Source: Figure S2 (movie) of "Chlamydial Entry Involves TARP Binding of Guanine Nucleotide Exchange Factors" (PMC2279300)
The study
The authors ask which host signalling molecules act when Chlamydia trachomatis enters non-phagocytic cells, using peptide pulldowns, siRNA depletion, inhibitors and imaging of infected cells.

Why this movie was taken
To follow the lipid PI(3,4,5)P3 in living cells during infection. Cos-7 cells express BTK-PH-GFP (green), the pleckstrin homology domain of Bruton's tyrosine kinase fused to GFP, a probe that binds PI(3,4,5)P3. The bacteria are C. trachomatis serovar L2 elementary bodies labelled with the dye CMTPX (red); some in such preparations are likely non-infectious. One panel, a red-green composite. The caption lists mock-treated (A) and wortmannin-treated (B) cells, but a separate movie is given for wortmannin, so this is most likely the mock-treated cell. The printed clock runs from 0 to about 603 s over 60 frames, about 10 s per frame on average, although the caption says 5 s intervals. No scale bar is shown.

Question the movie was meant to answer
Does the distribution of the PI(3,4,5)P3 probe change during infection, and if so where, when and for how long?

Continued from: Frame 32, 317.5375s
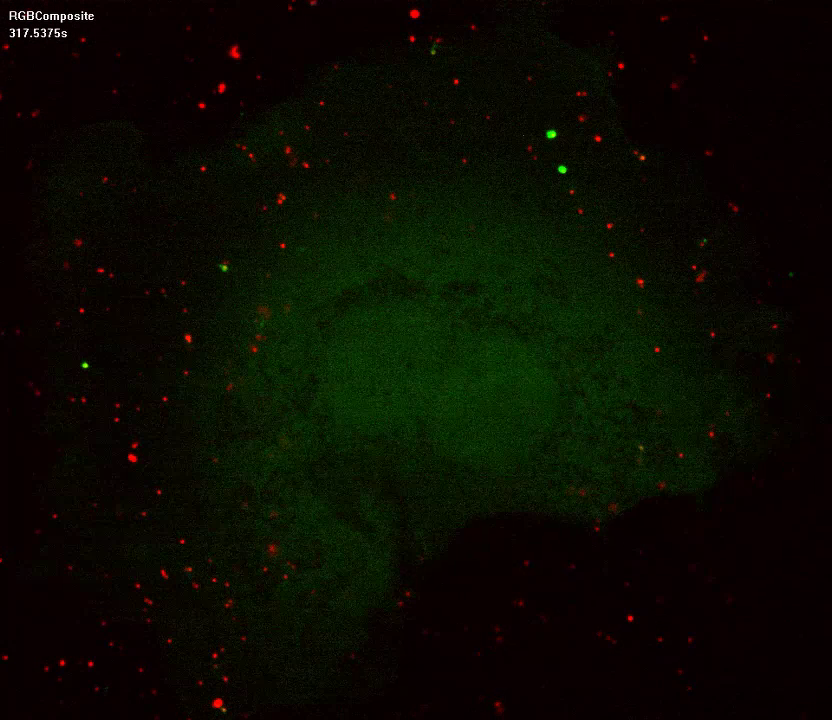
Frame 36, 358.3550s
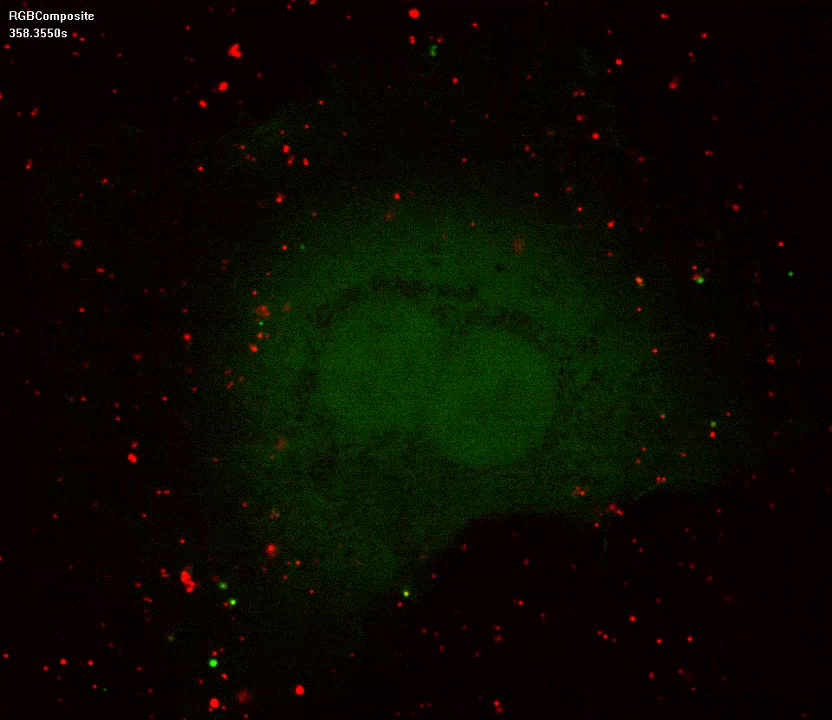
The Cos-7 cell has switched off the PI(3,4,5)P3 patches that dominated at 317 s and started new ones at other bacteria. Of the two neighbouring strong patches, one falls to less than half by 327 s and both are gone by 338 s, while the surrounding lamella is still visible and the first bacterium keeps its CMTPX, so defocus is a poor explanation. A bacterium just beyond them builds probe from a trace at 327 s to a clear patch at 348 s and has lost it by 358 s; a signal spreading along the membrane is possible, but independent timing is simpler. A contact farther along that side flares strongly at 348 s and is still lit at 358 s.

Across the cell, a lamellar contact turns on by 338 s and stays bright, and two more brighten nearby at 358 s, beside a newly arrived clump that itself remains silent. A contact on the concave margin builds gradually, whereas one in the perinuclear region pulses for only about 20 s. The upper-margin patch persists, outlasting most others.

These late gains occur as the lamellae blur and two rounded nuclei sharpen, strengthening the binucleate reading. Probably PI3-kinase starts and phosphatases clear the lipid at each contact separately; uptake remains unresolved.

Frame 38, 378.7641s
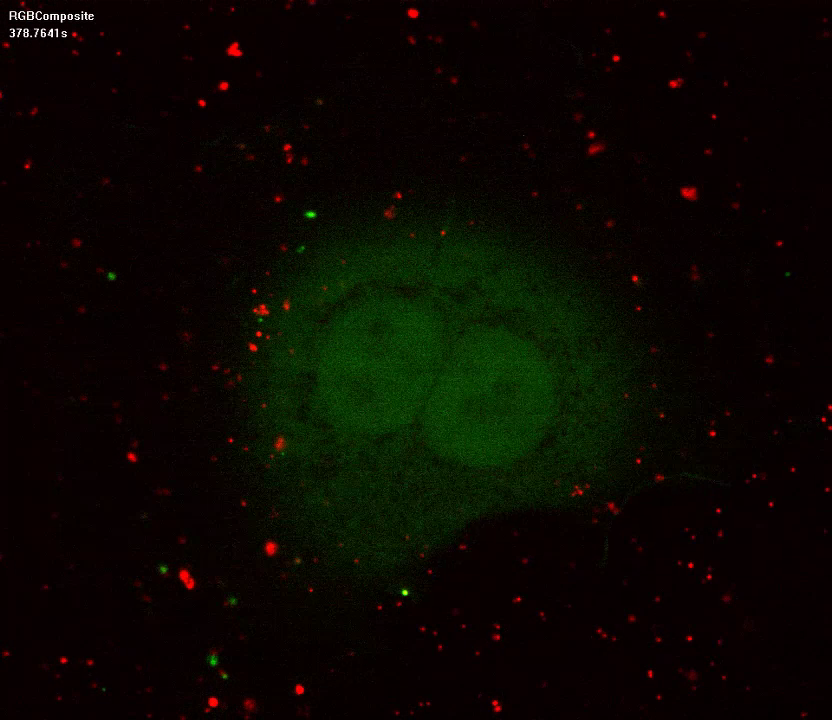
The Cos-7 cell is still starting PI(3,4,5)P3 responses at new contacts while earlier ones decline. Beside the perinuclear region, a site with only a faint CMTPX spot at 358 s and no clear probe at 368 s carries intense BTK-PH-GFP at 379 s, so lipid synthesis there probably switched on within about 11 s. Two contacts on the outer lamellae build more slowly, from faint at 368 s to distinct at 379 s, and the concave-margin patch stays bright throughout.

Of the three recently bright lamellar sites, two dim or vanish by 379 s and the third weakens, with a small mixed signal now beside it. The long-lived upper-margin patch and two spots on the far lamella are lost by 368 s. These losses are less secure than the gains, because the focal plane is rising as the lamellae fade.

Both nuclei now stand apart, with darker areas inside that are probably nucleoli excluding probe, further supporting a binucleate cell.

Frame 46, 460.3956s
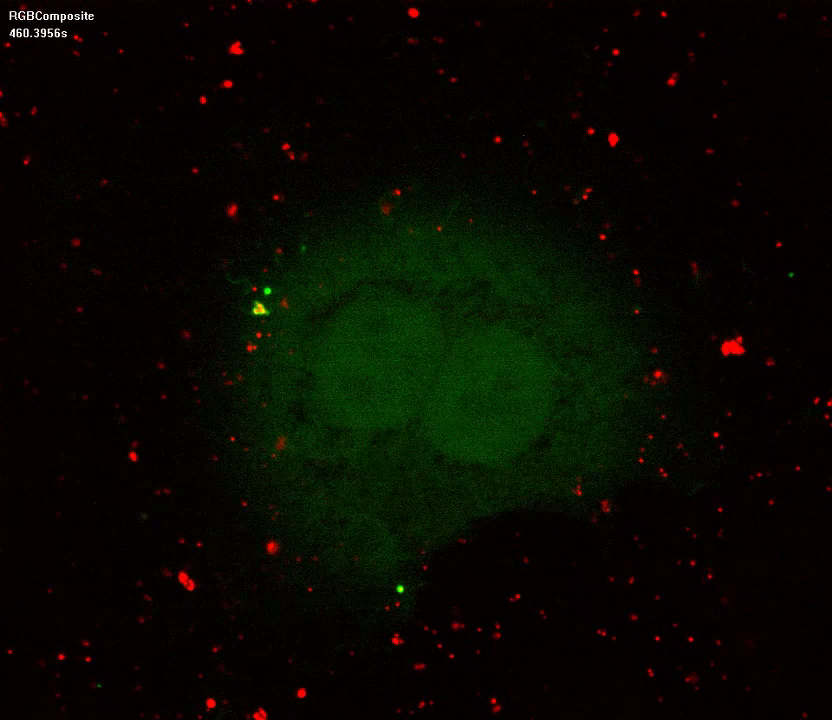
The Cos-7 cell shifts its PI(3,4,5)P3 response onto a bound cluster of bacteria that had been almost silent. The cluster, on the flank nearest the perinuclear region, gains BTK-PH-GFP weakly by about 440 s, then strongly by 450-460 s, with the probe rimming the bacteria as membrane drawn around them might. A compact patch appears beside it only between 440 and 450 s. CMTPX remains in the cluster, so PI3-kinase activity probably began beneath bacteria already in place. A thin probe-outlined line nearby could be a membrane fold, but no engulfment is resolved.

The intense site seen at 379 s stays bright through 419 s, spreading well beyond its small bacterium, shrinks by 429 s and is gone by 440 s, a pulse of roughly 50-70 s. Several other contacts on the lamellae and margins pulse for only 10-30 s between 388 and 429 s. The concave-margin patch has persisted for about 100 s at full brightness, far longer than most, perhaps through continued synthesis or slow lipid removal. Losses on the outer lamella are less certain because of focus. Large clumps reaching the far flank by 450 s stay silent, so particle load alone does not produce the signal.

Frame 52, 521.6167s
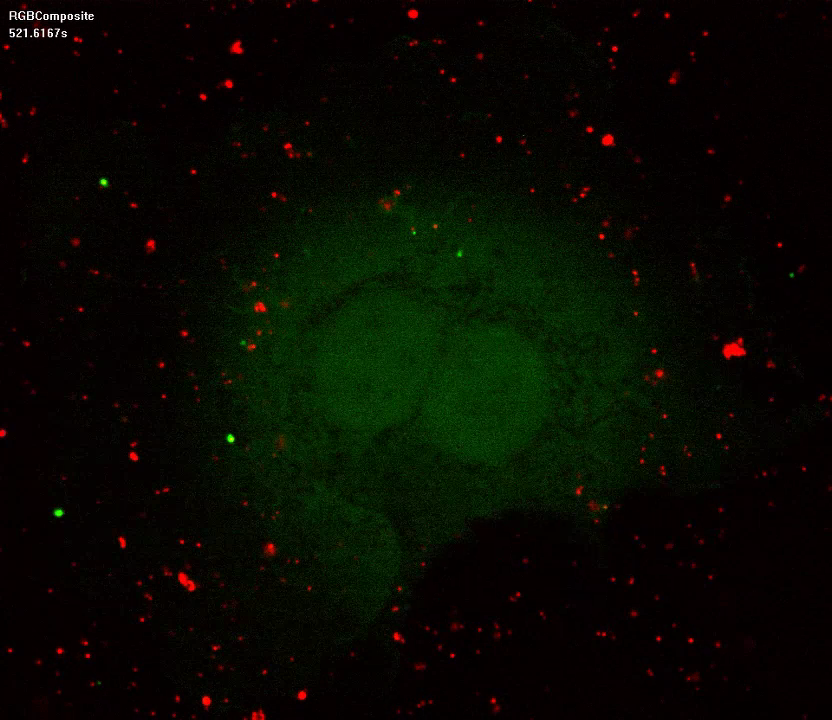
The Cos-7 cell has cleared PI(3,4,5)P3 from its bacterial cluster and lit up other contacts, so it can still respond beyond 500 s. The cluster holds BTK-PH-GFP through 470 s, dims at 481-490 s and is essentially CMTPX-only by 501 s, so lipid loss there takes about 20-30 s without the bacteria leaving. Its compact neighbour vanishes by 481 s. The concave-margin patch finally ends by 490 s, within one 10 s step, after about 140 s including its slow build-up.

On the near flank, a bacterium present without clear probe since about 369 s gains intense probe by 481 s and keeps it through 522 s, a wait of about 100 s. A contact on the far side of the cell body pulses for about 40-60 s, and sites on the outer lamella switch on at 490 s and 522 s. The nuclei stay fairly sharp, so defocus is unlikely to explain the cluster's loss.

Two contacts briefly show a bright spot with a short tail, perhaps lipid along a membrane fold or projection. A faint ring of probe also surrounds a bound clump above the nuclei, as a shallow membrane cup might, though membrane folded around it without new lipid could look the same. Large far-flank clumps remain silent, and entry is unresolved.

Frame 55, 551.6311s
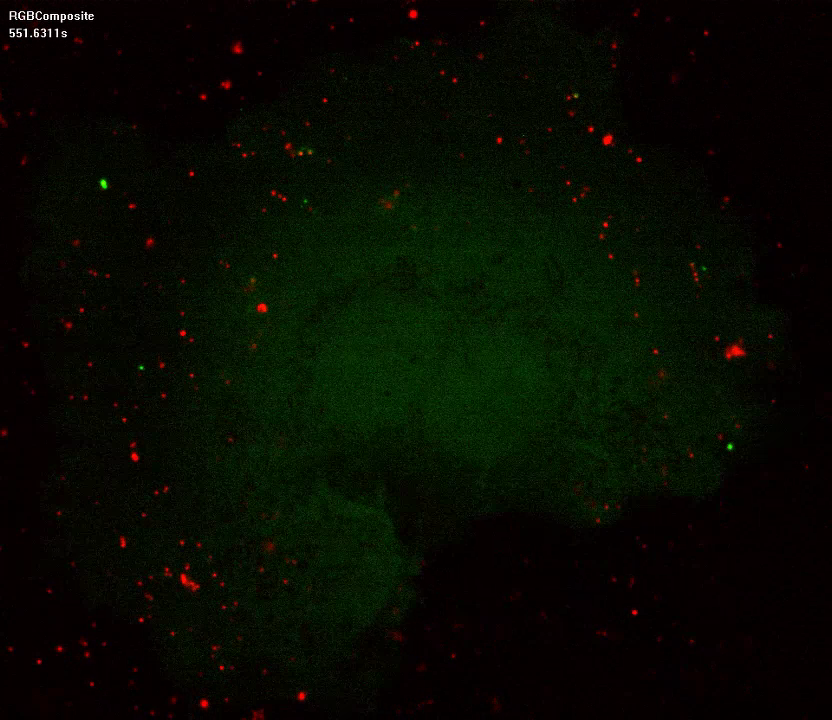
The Cos-7 cell is still starting and ending PI(3,4,5)P3 responses at separate contacts near 550 s, with no sign of a whole-cell rise. One bright outer-lamella patch falls to a trace by 531 s, and two perinuclear spots dim or vanish, while the nuclei stay sharp. Lipid removal is therefore more likely than defocus.

The near-flank bacterium noted earlier holds intense BTK-PH-GFP through 542 s, then loses it by 552 s, leaving faint CMTPX. This pulse of roughly 60-80 s outlasts most others, and its end is faster than its plateau, as expected if PI3-kinase stops and phosphatases dominate. An outer-lamella patch remains bright throughout.

New signals include an outer-lamella spot that builds from 542 to 552 s, weak mixed spots along the upper lamellae, and an intense far-side spot appearing within about 10 s. The lamellae sharpen and the nuclei blur as these emerge, so their onsets are less secure. The far-side spot has no clear CMTPX of its own, leaving its bacterium unconfirmed. The refocused lamella beside the concave margin, ragged at the start, now ends in a smooth, brightly edged fold, so the cell has also remodelled its edge there; nothing here ties that to the bacteria.

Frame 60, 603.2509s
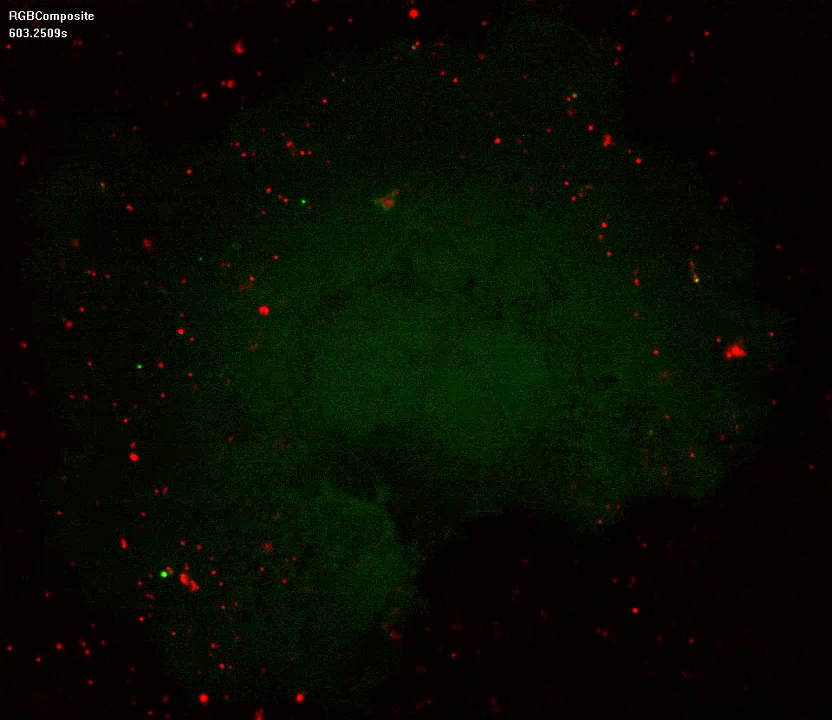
The Cos-7 cell is still turning PI(3,4,5)P3 responses on and off when recording ends at 603 s. The bright outer-lamella patch collapses to a trace by 562 s, leaving a small CMTPX spot, and the unconfirmed far-side spot dims over the same interval and is gone by 572 s. This again fits halted PI3-kinase activity followed by phosphatase clearance. In contrast, the outer-lamella spot that brightened at 552 s stays on through 603 s, at least 50 s, beside a small, faint CMTPX spot.

Beside a large bacterial clump, a small bacterium already in place gains a trace of probe by 583 s, clear signal by 592 s and intense signal by 603 s. This onset precedes the final drop in focus, so it is probably real synthesis; the clump itself remains silent. Around the cluster above the nuclei the ring of probe becomes tighter and brighter, perhaps membrane closing around it or several contacts responding together; the change of focus may contribute. Two perinuclear spots brighten at 582-592 s, then vanish as focus falls, so their endings are less certain.

Across the movie, the lipid appears in brief patches at individual contacts, mostly for tens of seconds and never across the whole cell. Whether each pulse accompanies entry remains unresolved.

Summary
Chlamydial elementary bodies induce their own uptake by non-phagocytic cells. This Cos-7 cell answers some of them with small PI(3,4,5)P3 patches. Through 21 s its BTK-PH-GFP is diffuse, as expected when the lipid is scarce. Bacteria are recognisable on the cell from about 32-41 s, and several hold still by 52 s without recruiting probe. The first patch forms between about 113 and 123 s on the bacterium that arrived first, 80-90 s after it appeared, and fades by 154 s, though its CMTPX remains. From about 200 s many contacts switch on and off independently. Most pulses last tens of seconds, but one on the concave margin lasts about 140 s, and new ones still start near 600 s. Probably PI3-kinase makes the lipid at the contact and phosphatases such as PTEN or SHIP then remove it. Only about one in six of the bacterial spots followed over the cell gains strong probe, and no whole-cell rise is seen. Focus wanders, from thin lamellae to two sharp nuclei near 379 s, so the most secure changes are those that run against the focal shift or against steady CMTPX.

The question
Largely yes. The probe changes from diffuse (0-52 s) to discrete patches at or beside individual bacteria, over lamellae, margins and the perinuclear region, from about 113-123 s to the end. The 277, 379 and 603 s frames show examples. Most patches last roughly 20-60 s, and a few last longer. Loss of probe while CMTPX stays (154, 501 s) shows that signalling can end without the bacterium leaving. In the companion movie of a wortmannin-treated cell, none of about 200 bacterial spots followed over the cell gains a patch, against 47 of 275 here by the same measure, so the patches probably depend on PI3-kinase. That is one cell per condition, and the wortmannin cell has a brighter probe background that could hide weak patches. With 10 s sampling and one drifting focal plane, durations are approximate, and some patches lack a confirmed bacterium. Entry is not resolved. Elsewhere, PI3-kinase inhibitors did not significantly reduce chlamydial entry (PMC5955597, PMC11164928), so a patch should not be read as proof of uptake.

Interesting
1. Pulse length varies several-fold within one cell. Local PI3-kinase or phosphatase activity, or stalled uptake, could set it. I am fairly confident of the variation, but not of its cause. Faster volumetric imaging with PTEN or SHIP depletion, plus a marker of bacteria still outside, would test this.

2. Responding bacteria are on the whole about as CMTPX-bright as silent ones, yet only 1 of the 19 brightest spots over the cell responded, and large clumps near the margins stay silent. Clumps may be damaged or non-infectious, or heavy labelling may impair infectivity. Confidence is moderate for the pattern, because the brightest group is small, and low for the cause. More cells, with heat-killed bacteria and a different label as controls, would help.

3. Several contacts respond long after the bacterium appears: about 80-100 s for the first two and for one on the near flank. A bound cluster near the nuclei lights up only at about 440-460 s, with probe rimming the bacteria, then clears by 501 s. Delayed effector delivery, or neighbouring bacteria sharing one signalling patch, could explain this. Confidence in the late onset is moderate to high, since CMTPX was already there and the nuclei stayed sharp. Imaging PI(3,4,5)P3 with actin, with and without secretion inhibitors, would distinguish these.

